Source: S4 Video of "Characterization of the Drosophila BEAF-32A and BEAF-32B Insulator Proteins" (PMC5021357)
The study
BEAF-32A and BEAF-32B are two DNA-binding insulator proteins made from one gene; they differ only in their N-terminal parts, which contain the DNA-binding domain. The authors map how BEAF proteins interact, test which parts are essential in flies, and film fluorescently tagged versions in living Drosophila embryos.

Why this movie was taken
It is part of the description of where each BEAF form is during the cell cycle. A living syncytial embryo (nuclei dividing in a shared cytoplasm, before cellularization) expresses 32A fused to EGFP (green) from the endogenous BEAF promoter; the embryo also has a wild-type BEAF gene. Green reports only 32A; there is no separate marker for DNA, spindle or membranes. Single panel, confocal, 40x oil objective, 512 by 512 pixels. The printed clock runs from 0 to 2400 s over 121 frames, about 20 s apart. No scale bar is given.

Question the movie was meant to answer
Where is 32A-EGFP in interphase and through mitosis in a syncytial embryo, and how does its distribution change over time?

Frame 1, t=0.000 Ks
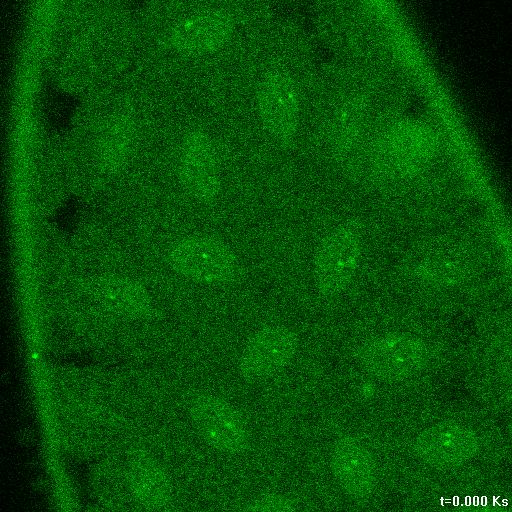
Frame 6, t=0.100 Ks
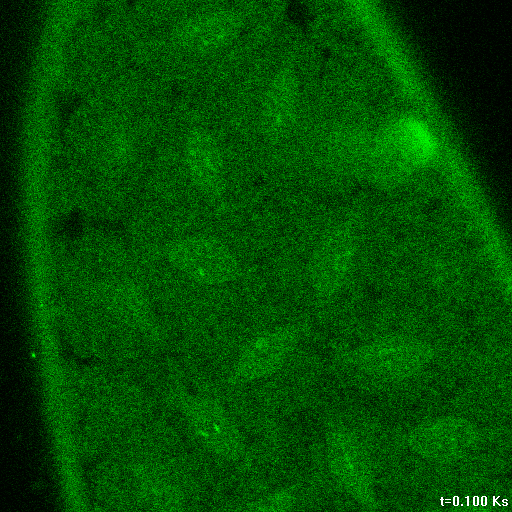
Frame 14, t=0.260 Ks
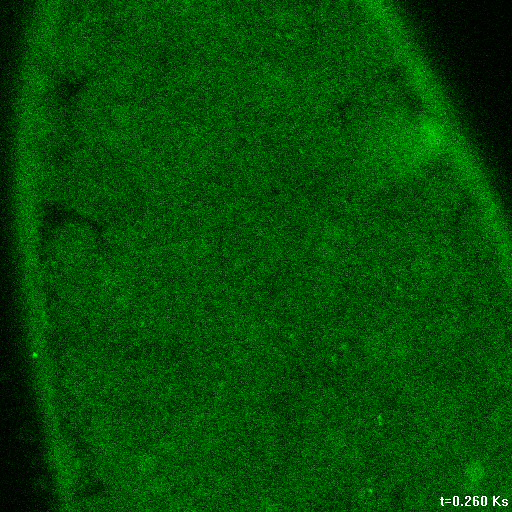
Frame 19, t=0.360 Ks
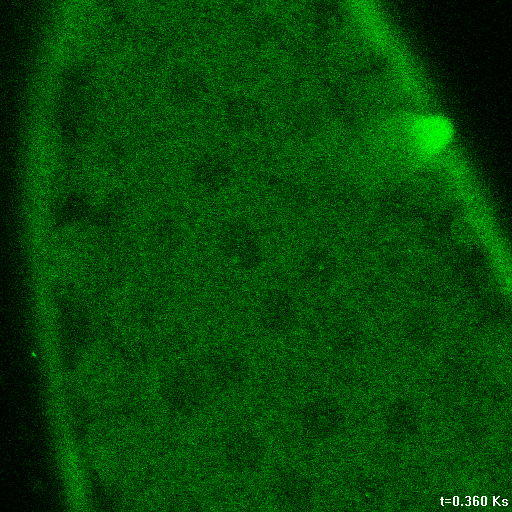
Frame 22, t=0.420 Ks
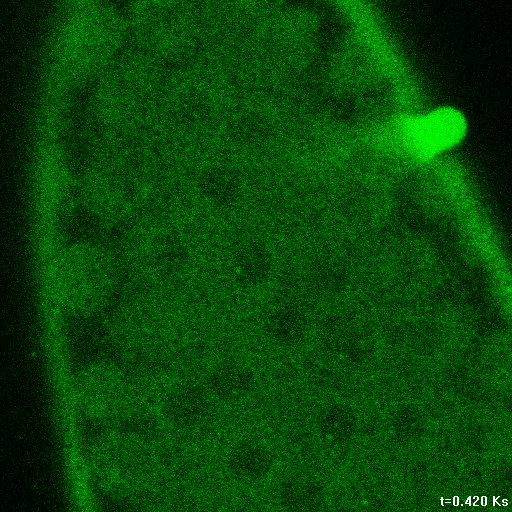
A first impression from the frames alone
Mitotic 32A foci number only one or two per nucleus, and two per daughter after anaphase, as if 32A marks one dominant locus on each homolog. Frames: most metaphase domains hold one or two sharp foci. At about 200 s (frame 11), small close pairs of foci sit at many separated sites, as if each daughter carries two. The same behaviour recurs in the second mitosis, where foci near 880 s often look single and later pairs lie across the spindle axis. Established knowledge: BEAF binds many dispersed sites in the genome, and some other fly DNA-binding proteins, such as GAGA factor, gather on satellite repeats in mitosis. Inference: a count capped near two suggests one large clustered site, probably a repeat block on one chromosome, with homologs apart, rather than general mitotic binding. It would be an unusual site preference for the isoform that flies do not need.

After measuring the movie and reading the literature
At most two BEAF-32A spots per daughter nucleus
In one living fly embryo, the DNA-binding protein BEAF-32A formed at most two bright dots at each end of a dividing nucleus (two at 18 of 23 ends, one at 5, three at none), fewer than expected if it marked every centromere; which DNA it marks was not tested.

BEAF-32A is one of two DNA-binding proteins from the BEAF gene, and the one flies can do without. Most of it spreads through the mitotic spindle region, but a small part forms sharp dots. The reader proposed one or two dots per nucleus, two per daughter, marking one locus on each homolog.

What could not be tested comes first: there is no z-stack, centromere marker, DNA probe or sexed embryo. Locus, homolog identity and cause are therefore inference.

The ceiling is seen. In the first mitosis I followed 23 ends with dots over frames 9-12: 18 reached two, five reached one, none reached three. No end has three dots at any of four thresholds, and the third-brightest peak near pairs resembles noise. Inverted images give essentially no dots. In metaphase, domains hold zero to two dots, near the middle; many show none. 'Exactly two' is weaker: in the second mitosis 20 ends had one and 6 had two in frame 58, and in the S6 embryo 12 chromatin masses had one and only 1 had two in frame 26.

The dots most likely belong to chromosomes. In S6, where histone is labelled, they sit on chromatin in anaphase, mainly at tips facing the poles. In metaphase the evidence is less clean: two of seven foci in frame 21 lay outside the histone edge, and frame 19 is no better than chance. Centrosomes are unlikely, as dots start mid-spindle. The 32B movies lack comparable dots; spots of equal relative brightness would mostly have been found, fainter ones not.

The paper already reports the dots: two to four, occasional, absent for 32B, probably at centromeres or kinetochores. Fig 5F is this embryo and S3 Fig shows the tips. What it does not draw out is the arithmetic. A daughter has eight centromeres (established knowledge), so a ceiling of two argues against equal binding at all of them and for one favoured site near the centromere of one chromosome pair. I put that at about 50%, because sites may be hidden, merged or on unlike chromosomes. Nothing here identifies a repeat.

Fly proteins that favour particular satellites are known: Prod on chromosomes 2 and 3, and GAGA factor in centromeric heterochromatin. My searches found no paper placing 32A on a given satellite or chromosome. What is left as new is a count and a sharper reading of a published observation, from one clear embryo. DNA FISH in sexed embryos, with a centromere marker and z-stacks, would decide.

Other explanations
(1) Several, but not all, chromosomes' centromeric regions, some out of plane, merged or too weak: not excluded, about 20%. (2) All centromeres or kinetochores (the authors' wording is centromeres or possibly kinetochores). For: tips face the poles (S3 Fig). Against: eight expected, never more than two at 23 ends, third peak at noise. About 8%. (3) Two non-homologous sites (for example X and Y rDNA): not excluded, about 12%. (4) Paired centrosomes in late anaphase, which could also give two dots. Against: mid-spindle in metaphase, on chromatin in S6 anaphase (signed distances in a check are all negative in frames 1-3 and 25-27 but that mask was generous). For: the two frame-21 foci outside the H2Av edge. No centrosome marker; about 6%. (5) Noise or frame-averaging doubles: inverted images give 0-1 and pairs recur in frames 20 s apart. About 2%.

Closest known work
Nearest: PMC5021357 (opened; source): the same foci in the same embryo, 'two to four', called centromeric or kinetochore. Left as new: the per-end count with a ceiling of two, and the argument that this is too few for all centromeres. PMC8897465 (passages opened): GAF-GFP in fly embryos, mitotic retention and large puncta in centromeric heterochromatin; different protein. PMC6382350 (passages opened): Prod binds a satellite on chromosomes 2 and 3; AACAC marks 2 and dodeca marks 3, so proteins and repeats marking few chromosomes are a known kind. PMC5963817 (passages opened): 1.686 repeat as 4 loci live, one Y-linked AATAC focus in embryos; few foci identify a repeat; different protein. PMC11734925 (searched inside, no match for BEAF or insulator). PMC13025758 (passages opened): 32B but not 32A transgene rescues. PMC2760206 and PMC2605929: seen in search results only.

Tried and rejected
32B control: S5 gave 0 detections except one in frame 101. With a retuned detector, injected spots at the main movie's relative brightness (1.27 x cytoplasm) were recovered 63-77% (small) to 100% (larger), against 0-3 real detections per mitotic frame; at 0.6 x only 0-33% were recovered, so weaker 32B foci would be missed. S3 green: 0-4 detections per frame, in all phases, against 0 in inverted images, so a few weak foci cannot be excluded; no clear ones by eye, and main-brightness spots would be recovered in full in the one frame tested. My first injection test had no power and is not used. A check's S6 mask was generous and fragmented; its negative distances are weak evidence. Homolog size difference: dim/bright ratio median 0.76, uninformative without a marker. Focus clusters lay at 0.38-0.83 of the segmented half length (one at 1.21), so the main movie alone does not place them at chromosome tips.

